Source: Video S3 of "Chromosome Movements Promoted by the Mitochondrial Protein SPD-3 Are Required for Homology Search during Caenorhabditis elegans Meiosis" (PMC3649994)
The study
The authors study early meiosis in the germ line of the nematode C. elegans, when homologous chromosomes find and pair with each other. One chromosome end, carrying the pairing center, is tethered to the inner nuclear envelope at aggregates of the protein SUN-1. They compare wild-type worms with worms mutant for the mitochondrial protein SPD-3 and with other mutants and treatments.

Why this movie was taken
It is the wild-type control for the mutant movies. Live adult hermaphrodites immobilised with levamisole express SUN-1::GFP (shown in grey), which marks the nuclear envelope and the SUN-1 aggregates on it. The field shows many germ-line nuclei, filmed in the transition zone (leptotene-zygotene). Single panel, widefield deconvolution microscope. Z-stacks at 1 µm spacing through the whole depth of the nuclei were taken every 5 s for about 6 min (71 frames); each frame is probably a maximum projection. No clock is printed. Scale bar 15 µm.

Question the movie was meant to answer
How do SUN-1::GFP aggregates on the nuclear envelope behave over time in wild-type nuclei?

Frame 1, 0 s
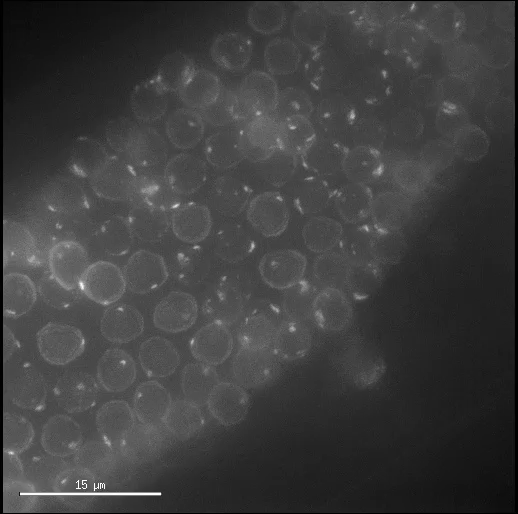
These germ-line nuclei are in early meiosis, and each must bring six pairs of homologous chromosomes together. SUN-1 spans the inner nuclear membrane. Earlier work shows that it binds the KASH protein ZYG-12 in the outer membrane, and that ZYG-12 engages dynein and cytoplasmic microtubules. Pairing-center proteins and the kinases CHK-2 and PLK-2 gather this bridge where a chromosome end attaches, so cytoplasmic force can pull the end along the envelope. Such movement is thought to help homologs meet and test their match. A patch can hold one end or several, so patches are not a count of chromosomes.

In this frame, SUN-1::GFP is split between a thin, even rim around each nucleus and much brighter aggregates on it, so many nuclei have already concentrated the protein at presumed attachment sites. Aggregates range from small spots to elongated plaques, and in several nuclei they sit together on one side, as expected if ends are being gathered. Neighbours differ: some nuclei carry several aggregates, while others, especially among those with clear, smooth rims, show one or two or almost none. They are probably at slightly different meiotic stages.

A single time point cannot show motion. The series will test whether aggregates travel, merge and separate, and set the wild-type standard for the spd-3 mutant.

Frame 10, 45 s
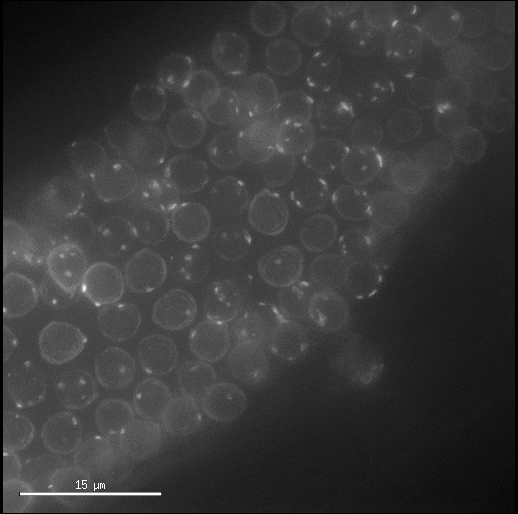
Attached chromosome ends are being moved along the nuclear envelope, and the SUN-1 patches holding them join and come apart within tens of seconds. Nuclei with many aggregates look rearranged every 5-10 s, while the nuclei themselves barely shift, so the patches move relative to the envelope and are not simply carried by tissue drift. In one central nucleus, a broad plaque seen to 10 s is drawn into a chain by 15-20 s, and by 45 s its pieces lie apart. A nucleus near the gonad edge likewise spreads a plaque into a string of spots along its rim. Elsewhere, two separated aggregates give way to one bright cluster.

Dynein pulling on ZYG-12 probably drives this, with patches coalescing when ends meet and parting when they are pulled different ways. Whether partners are homologous cannot be seen. Lone spots on smooth-rimmed nuclei differ: one stays nearly in place, while another shifts more than a micron across its nucleus. From about 30 s, the envelope of a large smooth nucleus is also drawn into a small peak under its SUN-1 spot, as expected if force acts through that site; earlier work saw a SUN-1 patch pull the nucleus outward in this way (PMC2991264). In projection, some apparent contacts may be overlaps, and nuclear rotation could contribute.

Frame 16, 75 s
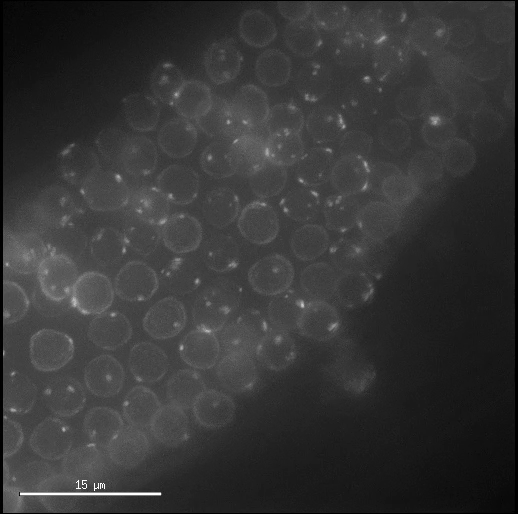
Chromosome ends in the active nuclei keep being gathered and dispersed, with no sign that their SUN-1 patches are settling. The whole gonad now drifts by about 1.4 µm, so motion has to be judged against each nucleus's own rim. In one central nucleus, patches scattered at 45-60 s collect into a group on one side by 65-75 s, while another patch stays apart. Its neighbour does the reverse: a curved chain of patches breaks up within about 10 s and remains spread out. Near the gonad edge, a plaque on the nuclear face is stretched into a bar at 60 s and lies at the rim by 65 s, having moved about 2 µm in 10 s. Such fast, differently directed moves fit dynein pulling each attachment site separately, though rotation may add to the plaque's shift.

The envelope yields and recovers. In the large smooth nucleus the spot-bearing peak stands about 0.6 µm proud of the rim at 60 s, and by 70-75 s it has flattened, with the spot stretched along it, as if pulling there had eased.

Clustering is not always brief: one compact bright cluster toward the far gonad margin lasts all 30 s. Single spots in several smooth-rimmed nuclei hardly move. In other work, the last SUN-1 aggregate kept into pachytene marks the X pairing center (PMC3591285), so some of these nuclei may be at a later stage.

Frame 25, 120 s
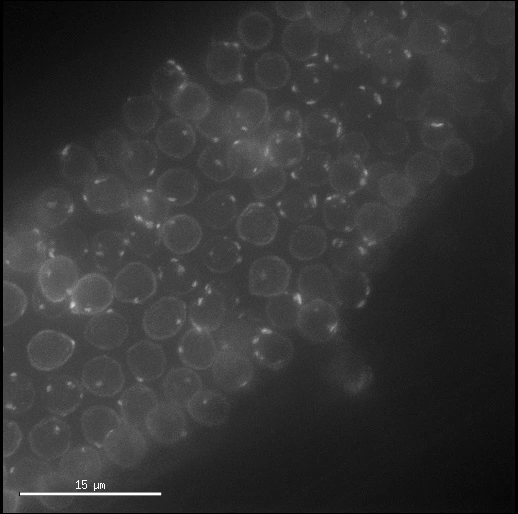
Even a cluster that seemed settled is open to rearrangement: the compact group toward the far gonad margin persists to about 115 s, then by 120 s lies as a thin bar at the border between nuclei. Its attachment sites have probably been drawn out along the envelope, though a turn of the nucleus to show a flat plaque edge-on would look similar. In a central nucleus, clustered patches spread along the rim by 90 s, occupy its adjoining side by 100 s and stay there to 120 s, so rapid relocation can alternate with relative rest.

The envelope goes on yielding to force. The large smooth nucleus, flattened at 75-80 s, is drawn out again under its SUN-1 spot from about 90 s and stays blunt-cornered. A nucleus at the near gonad edge is now angular, with patches at or near some of its corners, as expected if dynein pulls there. A smooth-rimmed central nucleus also becomes polygonal at 115-120 s without bright patches at its corners, so pressure from neighbours or cytoplasm remains possible. Several single spots still hardly move, but one shifts by about a micron toward the lower rim near 100 s.

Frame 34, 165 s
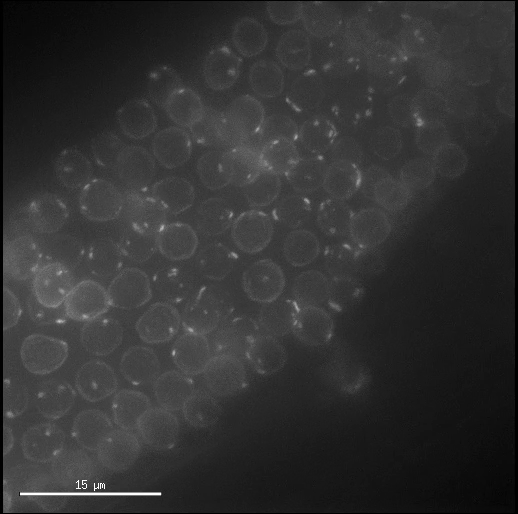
The nuclear envelope yields to force and then recovers. The smooth-rimmed central nucleus that was polygonal at 120 s is drawn to a single blunt point at 130-135 s, then is nearly round by 150 s. Its lone SUN-1 spot stays on its face, away from the point, so this bright patch is unlikely to be where the force acts. Fainter SUN-1/ZYG-12 bridges or outside pressure could do it. The angular edge nucleus also rounds up while its patches rearrange, as expected if pulling there eases. The large smooth nucleus, by contrast, keeps its corner throughout, with its SUN-1 spot there, so there a link between attachment site and force is more likely.

Chromosome ends keep regrouping at uneven rates. The thin bar toward the far gonad margin is one compact mass again at 130 s, but from about 140 s it is two patches up to a micron apart, still neighbours at 165 s. They lie where nuclei meet, so they may belong to more than one nucleus. Between two central nuclei, a compact plaque lengthens along the rim by 150 s and remains extended, perhaps because its ends are pulled apart without separating. In another nucleus, two patch groups hold opposite sides for most of the interval. Pulling may be balanced or paused there, so active nuclei need not move continuously.

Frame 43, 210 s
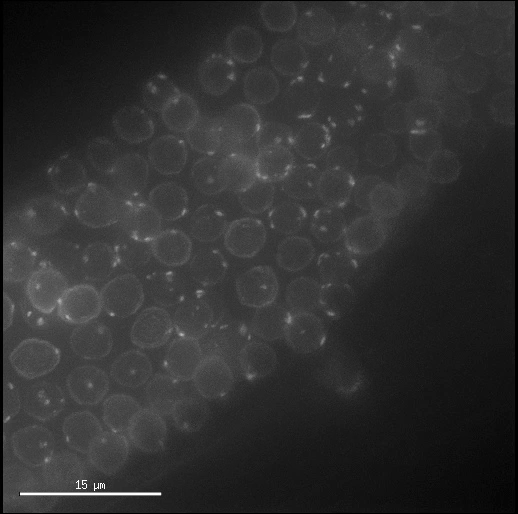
Chromosome ends are still being gathered and released, and a site that rested can suddenly move. In a smooth-rimmed nucleus toward the near gonad edge, the single SUN-1 spot sits on the rim to about 185 s, then lies near the middle of the face by 195 s, a shift of nearly 2 µm, and stays well inside to 210 s. Rotation of the nucleus could carry one spot the same way. Another lone spot nearby shifts by less than a micron.

Elsewhere, paired patches close into one mass by about 170 s, stay together to 205 s and show two parts again at 210 s, while an extended plaque breaks up between 175 and 195 s. The two far-margin patches are drawn into a curved chain where the nuclei meet by 190-205 s, and at 210 s form a bar with a separate patch beside it.

The large smooth nucleus keeps its blunt corner and SUN-1 spot, although the spot slips slightly round the rim at 190-200 s and then returns to the tip. This fits pulling at an attachment site better than the spotless point of the central nucleus, though neighbouring pressure remains possible.

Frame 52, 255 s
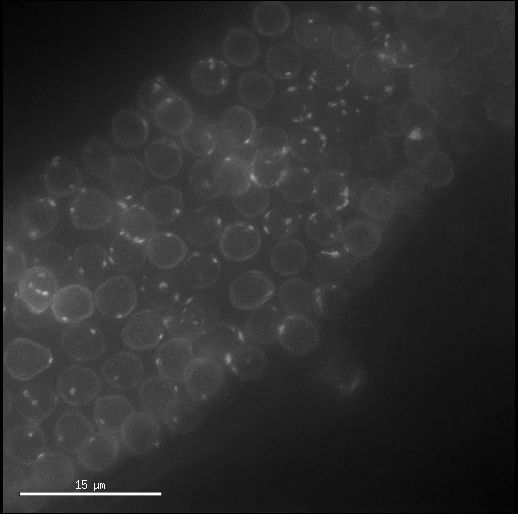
Attachment sites keep being pulled together and apart, and the envelope still appears to yield where one is anchored. The large smooth nucleus carries its SUN-1 spot on its blunt corner. The corner is less marked around 230 s, then sharper by 250 s, with the spot still at its tip and slightly farther round the rim. This strengthens the case for force acting through that site, though neighbours could still press on the envelope.

Elsewhere, one group cycles quickly: patches form a bar along the rim at 220-225 s, break up by 230 s, form a compact mass by 250 s and are a string again at 255 s. Near the gonad edge, patches spread around a nucleus collect into one elongated plaque on its upper rim by about 250 s. The far-margin bar shortens into two touching patches by 220 s and one mass by 240 s, which holds to 255 s. Dynein probably drives these reversals, while some lone spots shift only about a micron or less within their nuclei.

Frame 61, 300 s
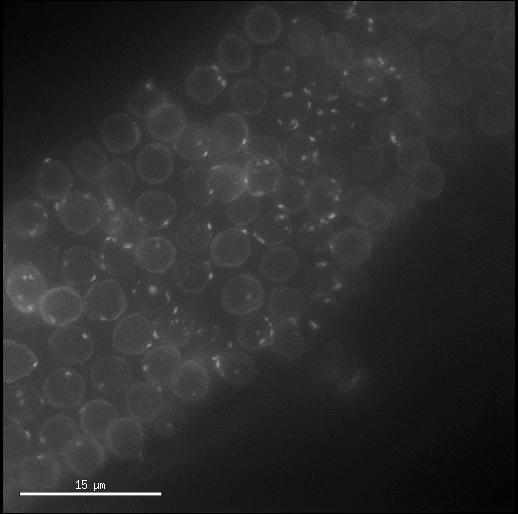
The cytoskeleton probably keeps pulling attached chromosome ends along the envelope, in sparsely marked nuclei as well as busy ones. The gonad drifts by over a micron, but within one smooth nucleus the lone SUN-1 patch, which had earlier shifted by about a micron at a time, travels about 2.5 µm from the lower face to the upper rim, lengthening or briefly doubling near 280 s. That patch may hold more than one end. In an oval central nucleus, a rim streak gives way to a spot on the face by about 285 s and the outline rounds up, though rotation could also expose it.

Gathering remains reversible: the plaque assembled near the gonad edge breaks up by 270 s and is well-separated patches at 300 s. The far-margin cluster, compact to about 265 s, spreads into a bar around 270-285 s, contracts by 290 s as it moves along the border between nuclei, and is smaller and elongated at 300 s, so its compact phases are not fixed.

The large smooth nucleus stays pointed, its spot at or close to the tip for more than three minutes, consistent with sustained pulling there. Pressure from neighbours is not excluded.

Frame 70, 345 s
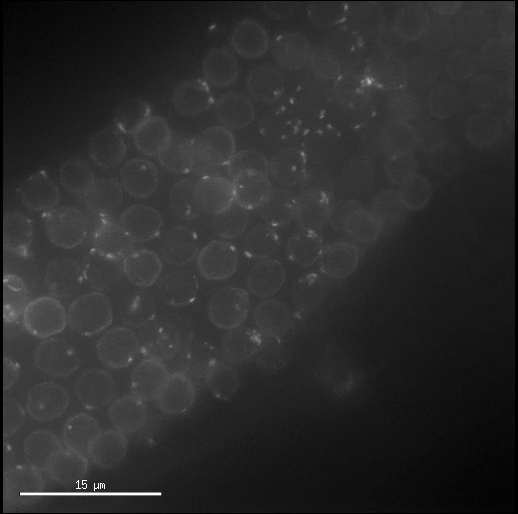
Chromosome ends still undergo rapid gathering, but the resulting groups do not all last equally long. Toward the upper part of the gonad, SUN-1 patches strung along a rim collect into one bright cluster by about 305-310 s, and it persists to 345 s. Because it lies between adjoining nuclei, neighbours may add some of its signal in projection. The far-margin cluster goes the other way: it shrinks to small spots by 305-315 s and is no longer visible at 320 s, though the nuclear rims around it remain. Its patch may have dispersed, or moved out of the imaged depth. Two nuclei toward the near gonad edge go from patches spread along their rims to compact groups by 345 s. Another patch does the reverse, lengthening into a bar by 330 s and staying extended.

The gonad drifts about 2 µm, yet lone patches also move within their own nuclei. One slides more than a micron down its rim, stretching on the way, as if dragged. Another rests near the upper rim to 320 s and is on the lower face by 325-330 s, so its travel is back and forth, unless the nucleus rotates. A third, on a smooth rim, hardly moves.

The large pointed nucleus drifts largely out of view, but its tip still carries the spot while it can be seen, so no relaxation is visible.

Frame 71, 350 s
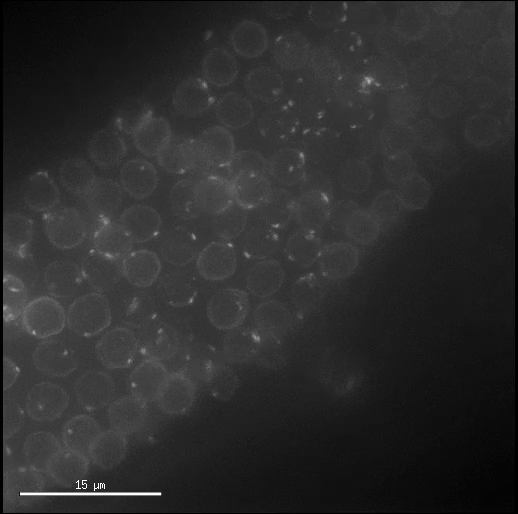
Even in these last 5 s, some attachment sites are redistributed along the envelope while others stay put. In a nucleus toward the near gonad edge, the SUN-1 group that was compact at 345 s is already spread as a short string along its upper rim, so that gathering was brief. A neighbour's cluster is drawn into a narrow bar along its rim, probably by dynein, though a plaque turned edge-on would look alike. The bright cluster toward the upper gonad persists, and several lone spots on smooth rims scarcely move.

Between two central nuclei, a streak at their shared border fades to a haze. It may have moved or left focus, so I would not call it dispersal.

Over the whole movie, wild-type patches repeatedly gather, stretch and part, at rates that differ between nuclei. That is the reference for spd-3; whether any joined ends are homologous remains unseen.

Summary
In early meiotic germ-line nuclei, SUN-1 in the inner nuclear membrane and ZYG-12 in the outer form a bridge. Earlier work shows that dynein uses it to move attached chromosome ends along the envelope, which probably helps homologs meet and test their match. At 0 s many nuclei already carried SUN-1 aggregates, while others had smooth rims with one spot or almost none. Patches then gathered, stretched and parted throughout: a plaque was drawn into a chain by 20 s and split by 45 s, scattered patches grouped by 65-75 s, and patches near the gonad edge formed a plaque by 250 s that broke up by 270 s. The far-margin cluster was compact for over a minute, then alternated between bars, separate patches and single masses, and was lost from view by 320 s. Some lone spots hardly moved, others rested and then travelled, one by about 2.5 µm before 300 s and back by 330 s. Several envelopes deformed and some recovered. The gonad drifted about 7 µm in all, so motion was judged within each nucleus. Regrouping continued to 350 s, with no sign of settling.

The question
Wild-type SUN-1::GFP aggregates are mobile and repeatedly rearrange: they coalesce into plaques, stretch into bars or strings, and separate, often within 5-30 s. The clearest evidence is at 10-45, 60-75, 175-210, 220-255 and 250-270 s. Activity is uneven, because multi-patch nuclei rearrange often, whereas some lone spots shift a micron or less. Earlier tracking likewise found most contacts between aggregates lasting under a minute (PMC2991264).

Bright patches linked from frame to frame, with drift removed, moved at a median of about 45 nm/s, and the fastest tenth at about 135 nm/s or more, in line with the 40-160 nm/s reported for most aggregates (PMC2991264). The same measure gave about 43 nm/s in the untreated control movie, 30 in spd-3, 20 in dhc-1 RNAi and 20 or less after azide. These are single movies, so they show direction rather than exact size. Projections every 5 s hide depth, miss fast moves and can make overlap look like fusion, and nuclear rotation was not excluded. I give no fusion rates. Chromosomes, homology and dynein are unlabelled.

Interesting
1. A large smooth nucleus was drawn out under its SUN-1 spot at about 30-65 s, by some 0.6 µm at 60 s, flattened by 70-80 s, and was pointed there again from about 90 s until it drifted out of view. One attachment site may transmit enough force to bend the envelope. I am fairly sure of the association, less of the cause, since another nucleus was pointed without a bright spot there at 130-135 s. Depleting dynein acutely, or cutting microtubules beside the tip, should relax it.

2. The far-margin cluster gathered and spread without a clear rhythm: it parted at 30-35 s, formed bars at 120-125, 210 and 270-285 s, and was two or more patches for much of 135-235 s. It lies where nuclei meet, so it may combine sites from neighbours, and its loss after 300 s could be dispersal or movement out of depth. Faster 3D imaging with a membrane marker and a pairing-center marker such as ZIM or HIM-8 would tell.

3. Some lone spots rested and then moved, and one lengthened or briefly doubled near 280 s. In other work the X pairing center keeps the last aggregate into pachytene (PMC3591285), so some of these spots may be the X in later nuclei, still mobile. I am fairly sure of the motion, unsure of the content. Staging nuclei by chromosome morphology and labelling HIM-8 would test this.

